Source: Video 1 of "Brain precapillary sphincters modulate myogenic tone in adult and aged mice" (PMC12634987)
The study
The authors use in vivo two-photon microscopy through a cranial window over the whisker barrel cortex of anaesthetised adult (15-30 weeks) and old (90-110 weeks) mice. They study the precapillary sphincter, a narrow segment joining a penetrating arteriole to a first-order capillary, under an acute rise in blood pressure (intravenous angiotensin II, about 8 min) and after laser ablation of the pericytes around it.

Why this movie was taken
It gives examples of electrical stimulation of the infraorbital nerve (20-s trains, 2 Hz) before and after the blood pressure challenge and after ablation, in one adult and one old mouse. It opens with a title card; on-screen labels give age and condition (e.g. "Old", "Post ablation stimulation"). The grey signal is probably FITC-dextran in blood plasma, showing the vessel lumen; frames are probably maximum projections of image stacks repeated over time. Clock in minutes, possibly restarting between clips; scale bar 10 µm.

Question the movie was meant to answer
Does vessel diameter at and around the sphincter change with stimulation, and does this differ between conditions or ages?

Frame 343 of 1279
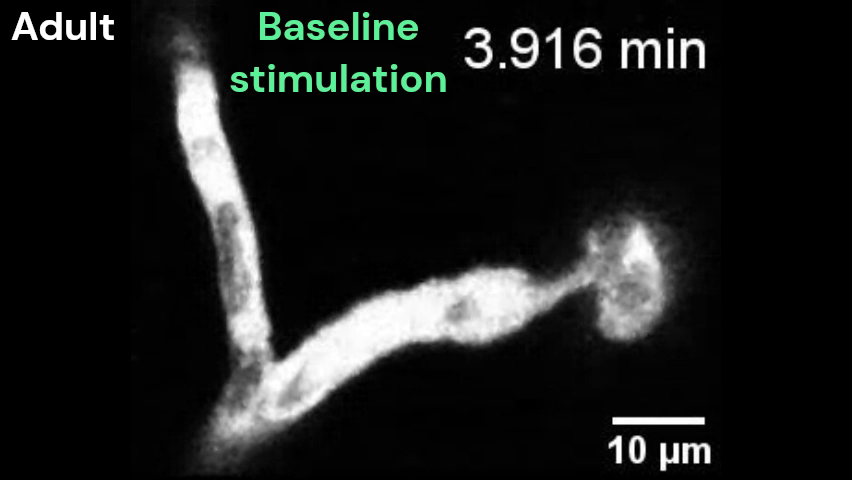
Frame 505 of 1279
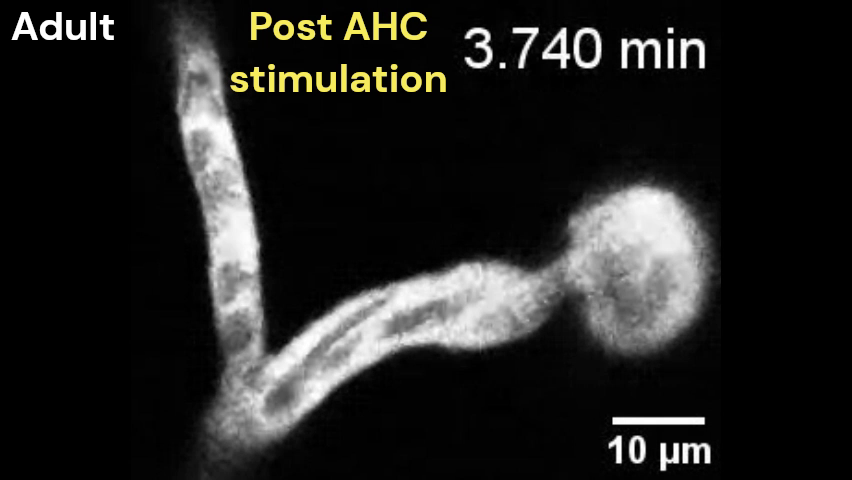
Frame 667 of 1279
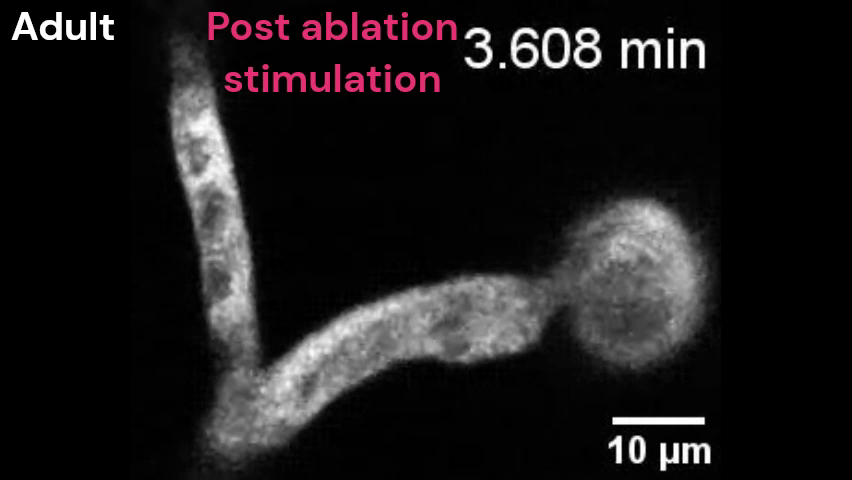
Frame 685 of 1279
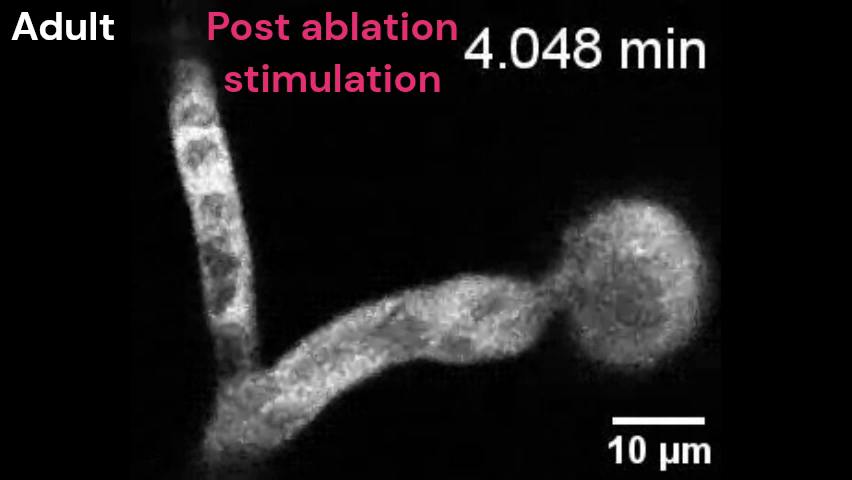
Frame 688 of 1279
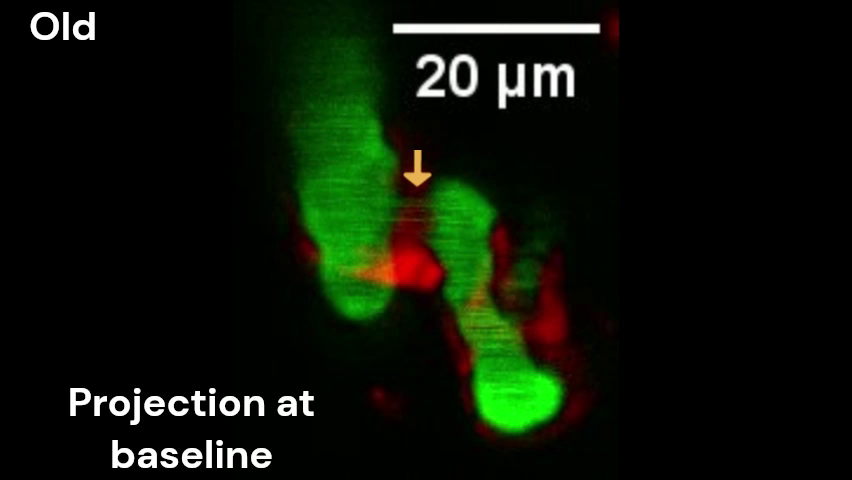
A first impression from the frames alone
The adult inlet stays widely dilated after the angiotensin pressure surge, and this lasts through the ablation trial. Seen: the arteriole goes from an indented profile of about 9.6 µm late in the baseline trial to a round one near 15.7 µm in the post-AHC trial. It stays near 15.5 µm after ablation, and neck and capillaries are also wider. The nerve response falls from about 35-40% to about 7% and then 5%. Known: angiotensin II constricts and raised pressure normally increases myogenic tone, so a lasting dilation is the opposite of the simple expectation. Inference: this could be forced dilation with loss of mural-cell force, pressure that is still high, autoregulatory dilation to a rebound pressure fall, or altered CO2 or anaesthesia. The ablation trial therefore starts from a vessel with little tone, so the lack of neck opening there says little about what the pericytes normally do. The old arteriole rests only about a fifth wider after the same label, which could hint at an age difference but is one vessel per age.

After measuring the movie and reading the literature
Brain arteriole rests wider after pressure surge
In one example adult mouse, a brain arteriole and the vessels it feeds rest wider in the recording made after an angiotensin pressure surge than before it and stay wide through the next recording, but what caused this was not tested and the paper's group average shows a much smaller change in the arteriole.

What is untested comes first. Nothing available here separates an after-effect of the pressure surge from a change in CO2, anaesthesia or time: there is no control without angiotensin, no dilator or constrictor test, and no physiological record for this animal.

What is seen is clear. A precapillary sphincter is a contractile gate between a penetrating arteriole and its first capillary. In the adult mouse the arteriole is small and notched at baseline, opens to a round profile during nerve stimulation and closes again. In the post-surge trial it rests round and large: 8.8 to 15.2 µm by steepest edge, or about 13.0 to 17.7 µm at a low threshold, and it stays so through the ablation trial. Capillaries and bulb are 14-22% wider. The neck is wider on averaged images (2.6-3.0 to about 4.9 µm), though noisy frame-by-frame widths show no change. Landmarks, capillary brightness and a separate baseline projection argue against a depth or display artefact. The old vessel also widens, so 2 of 2 vessels in the movie do.

Evidence on cause is mixed. The second trial is defined as after pressure has returned, and group pressures agree. The adult cohort sphincter is still about 20-25% wide 200 s after infusion, which favours a lasting after-effect. Against it, the cohort arteriole is only about 5% wider, the old cohort sphincter returns to near zero, and pial vessels in the only other usable movie change by 0-8%, so that movie does not repeat the finding (0 of 1). This adult arteriole is therefore an extreme example.

The paper expresses responses as percent of each trial's own starting diameter. In this adult vessel the evoked gain falls from 22% to 5% and 3%, while the post-surge resting calibre already exceeds the baseline evoked calibre (1 of 1 measurable). A wider start may explain part of the fall. That is inference: no maximum was measured, the old vessel widened at rest yet still opened by 16%, and the old cohort sphincter response is not reduced after the surge.

The suggested age difference is not supported: the increases overlap at similar thresholds, with one vessel per age.

The source paper, the only paper I opened, partly covers this: it plots the lasting sphincter dilation but, in what I read, not resting calibre across trials. Figs 4 and 6 were not viewed. Lasting dilation after acute hypertension is, from memory, a classical finding in surface arterioles; my searches did not retrieve it. I score it as a real but single-vessel case of a known kind.

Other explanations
Systemic state or slow drift (CO2, anaesthesia, time): about 33%. Fits dilation of all segments and persistence; gases were measured in some experiments and were normal, but cannot be matched to this animal.

Autoregulatory dilation to rebound low pressure: about 10%. Group mean falls only 3 mmHg, but from near 60 mmHg.

Pressure still high: about 4%, since Baseline 2 is by design after recovery.

Depth or display change: about 3%, against landmarks, brightness and the separate projection.

Age difference: not supported. Old arteriole +22-34% against +37% in the adult at low thresholds, one vessel each.

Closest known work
The only paper I opened is the source, PMC12634987: same preparation, plots sphincter dilation outlasting the surge and weaker evoked responses. Left as new: absolute resting arteriole and capillary calibre across the trials in one adult vessel.

Seen only as search openings, not opened: PMC12543325 (intermittent angiotensin II over 20-25 days, heightened pressure-evoked constriction, opposite direction); PMC6971292 (sphincters make the largest calibre changes); PMC8190257 (lower parenchymal arteriole tone after chronic hypoperfusion, different cause).

Lead from memory, not retrieved: work from about 1980 by Kontos, Wei and colleagues on cat pial arterioles staying dilated and poorly reactive after brief severe hypertension.

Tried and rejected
Half-maximum area threshold for the arteriole: mask broken by the dark core. Frame-by-frame neck width: too noisy and shows no change. One pial site in Video 2 failed. A check returned nothing; a check crashed and was redone as a check. Old baseline stimulation window was not correctly detected, so the old baseline response is not measured. Age contrast not supported.

